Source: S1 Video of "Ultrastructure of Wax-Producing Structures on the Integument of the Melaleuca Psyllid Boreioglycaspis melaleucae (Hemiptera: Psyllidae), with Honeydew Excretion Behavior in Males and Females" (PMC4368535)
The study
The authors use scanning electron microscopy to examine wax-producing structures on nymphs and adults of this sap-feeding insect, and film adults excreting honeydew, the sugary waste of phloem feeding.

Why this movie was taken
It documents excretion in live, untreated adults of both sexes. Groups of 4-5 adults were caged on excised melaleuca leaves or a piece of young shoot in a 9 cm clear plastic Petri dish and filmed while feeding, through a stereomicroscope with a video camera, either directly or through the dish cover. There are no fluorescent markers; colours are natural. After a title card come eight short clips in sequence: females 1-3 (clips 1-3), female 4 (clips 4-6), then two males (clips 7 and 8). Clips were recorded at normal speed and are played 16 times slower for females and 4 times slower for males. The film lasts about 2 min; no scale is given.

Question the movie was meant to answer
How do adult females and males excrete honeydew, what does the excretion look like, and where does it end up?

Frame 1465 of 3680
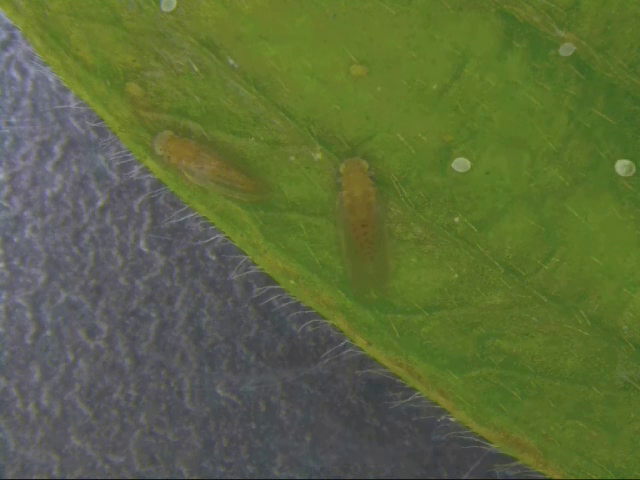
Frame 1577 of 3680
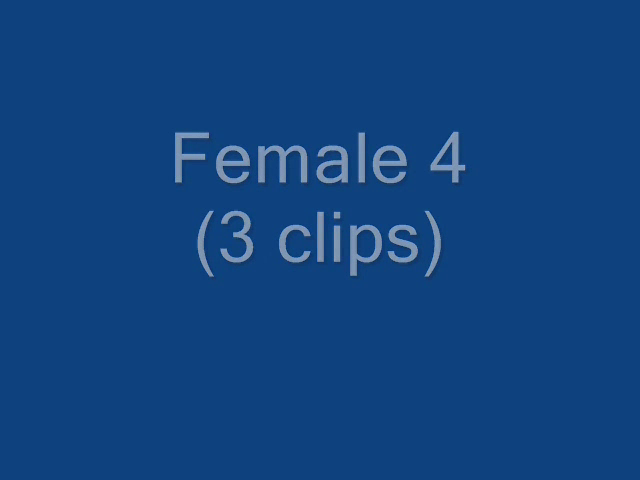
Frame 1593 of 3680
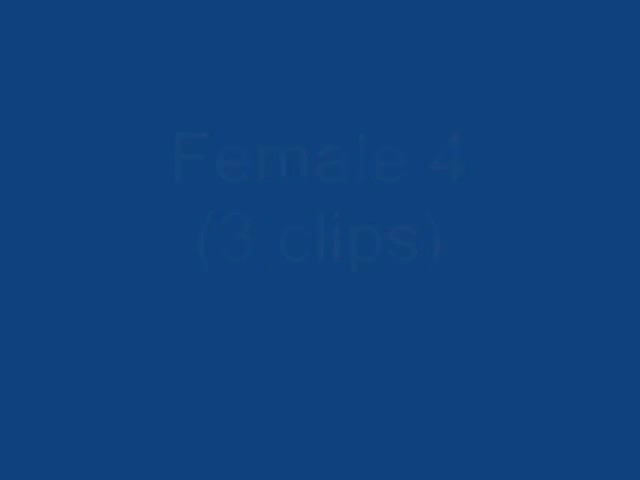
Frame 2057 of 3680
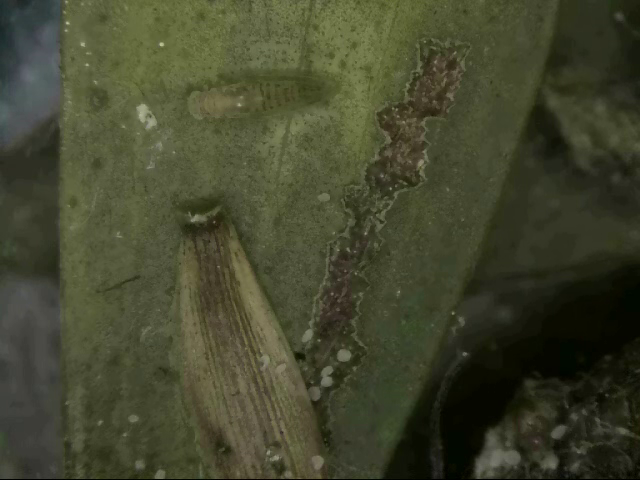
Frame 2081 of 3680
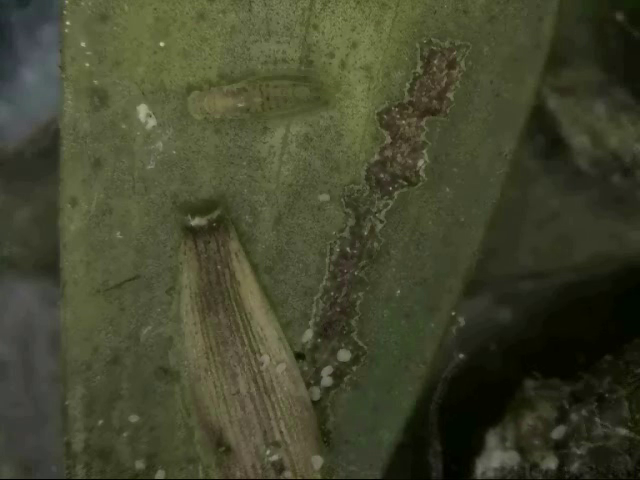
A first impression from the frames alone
Female 4 presents one pellet twice, then leaves it over closed wings while the abdomen is beneath them. Seen: she shortens the abdomen, brings the pellet up between the wings, lets the abdomen back and shortens it again. For about 0.1 s before launch the pellet sits as a sharp white block above wings that have closed, with the abdomen indistinct below. Inference: the wings may serve as a temporary shelf, and the pellet may already be detached from the anus. That would rule out an anal squeeze for this throw and require a strike or a wing movement. It would also require a surface that does not stick to wing membrane. The repeated lift could be a failed detachment or a repositioning. Established: Asian citrus psyllid females leave the pellet between the wings before striking it (PMC3677883).

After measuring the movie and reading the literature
Insect rests waste ball on wings before throwing
In one of six filmed throws by females, a sap-feeding insect lifted the same wax-coated waste ball twice, seemed to leave it for just under a tenth of a second on top of her wings, and then launched it, a manoeuvre her filmers had already described in words.

The test that would settle this, a side view of the gap between anus and pellet, cannot be run on this film. Everything said about detachment, wing support and the strike is inference from one of six female throws.

Female psyllids coat their honeydew in wax and throw it clear. The first reader noticed that in the first of female 4's three throws the pellet is presented twice and then sits above closed wings.

The pixels support what was seen. The bright pellet moves headward as the abdomen shortens (frames 1667-1716), slips back (1765) and comes forward again (1828). Only one pellet lands, first seen at 1912. Between 1849 and 1856 it steps 6.4 pixels sideways, while abdomen, head and thorax register at zero in that direction; a synthetic six-pixel shift is recovered as 5.9. It then stays as a crisp block over a blurred abdomen until 1891, about 0.07-0.09 s of real time. Compression refreshes do not explain it.

The likeliest account is that the pellet is left on or between the wing edges and then knocked off from below. Several things count against certainty. The registration covers the abdominal bands and not the hidden tip, and that frame pair matched poorly. Stripe contrast, my number for covered wings, is equally low in some frames where the abdomen is raised or its tip exposed. A thread to the anus and a wing-driven throw remain possible. So the claim that an anal squeeze is ruled out is too strong, and a special non-stick wing is not required: the authors show wax filaments covering female honeydew (Fig 4) and say wax makes it less sticky.

The idea is already in print. The source paper says that in some cases the female leaves the ball momentarily held between the wings, lowers the abdomen and strikes it, and the same group described it in Asian citrus psyllid. What the movie adds is the repeated lift, the approximate hold time, and that closed-wing parking is seen in one of female 4's three throws and none of the three by other females.

A possible lead weakened on testing. The parked pellet travelled 102 pixels against 365 and 383 for the same female's other throws (Fig 7A). But female 2, without parking, also dropped hers close by, and the parked pellet left the smallest landed spot. It is one event and may be chance.

Overall, this is a real, correctly seen event whose main interpretation the authors had already published.

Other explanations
Rivals 1 and 2 concern different questions, so the odds need not sum to one.
1. Pellet still joined to the anus by the hidden tip or a thread until launch (about 25%). For: contact is hidden, the pellet stays just behind the visible abdomen, and the tip was not registered. Against: sideways step without the abdominal bands; no tip or thread visible.
2. Launch by wing movement rather than abdominal strike (about 15%). For: the wings look closed and no tip emerges at 1898. Against: the authors report an abdominal thrust. Untested here: sampling is too sparse and the wing-edge trace (74-84 px) too noisy.
3. Compression artefact makes the block (under 5%). Against: six kept frames, sharpest away from refreshes, stable leaf control, and a real pellet then lands.
4. The first lift is a failed release, a repositioning or continued wax coating: not separable. The pellet is brighter in the second lift (peak 89-97 against 80), which may only mean better exposure.

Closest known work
PMC4368535 (opened): nearest; same species and video; already states the wing hold and the abdominal strike.
PMC3677883 (opened at passages): Asian citrus psyllid females leave the pellet 'momentarily held between the wings', bend the abdomen down, then strike. Same manoeuvre, another genus.
PMC9975225 (opened at passages): sharpshooters catapult liquid droplets with an anal stylus; it mentions aphids coating excrement with wax into non-sticky liquid marbles and kicking it. No wing shelf in the passages read.
Left as new: only the repeated lift, the approximate hold time and the count (1 of 6 throws).

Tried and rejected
- Refreshes or drift as the cause of the block: rejected.
- Closed-wing parking in females 1-3 and clips 5-6, by eye: none seen. Females 2 and 3 keep the pellet against the visible dark abdomen tip (frames 757-806 and 1275-1317); in clips 5-6 it disappears from the raised abdomen. Female 3's last frames (1324-1345) show the tip less clearly, so a brief hold between parted wings cannot be excluded there.
- Stripe contrast as a measure of wing closure: not specific.
- Wing jerk: trace too noisy, no positive control.
- Parking causes short throws: contradicted by female 2. Female 1's landing map is spoiled by leaf drift; female 3's pellet lies at the frame edge.
- Flight was not tracked: it falls within a few kept frames.

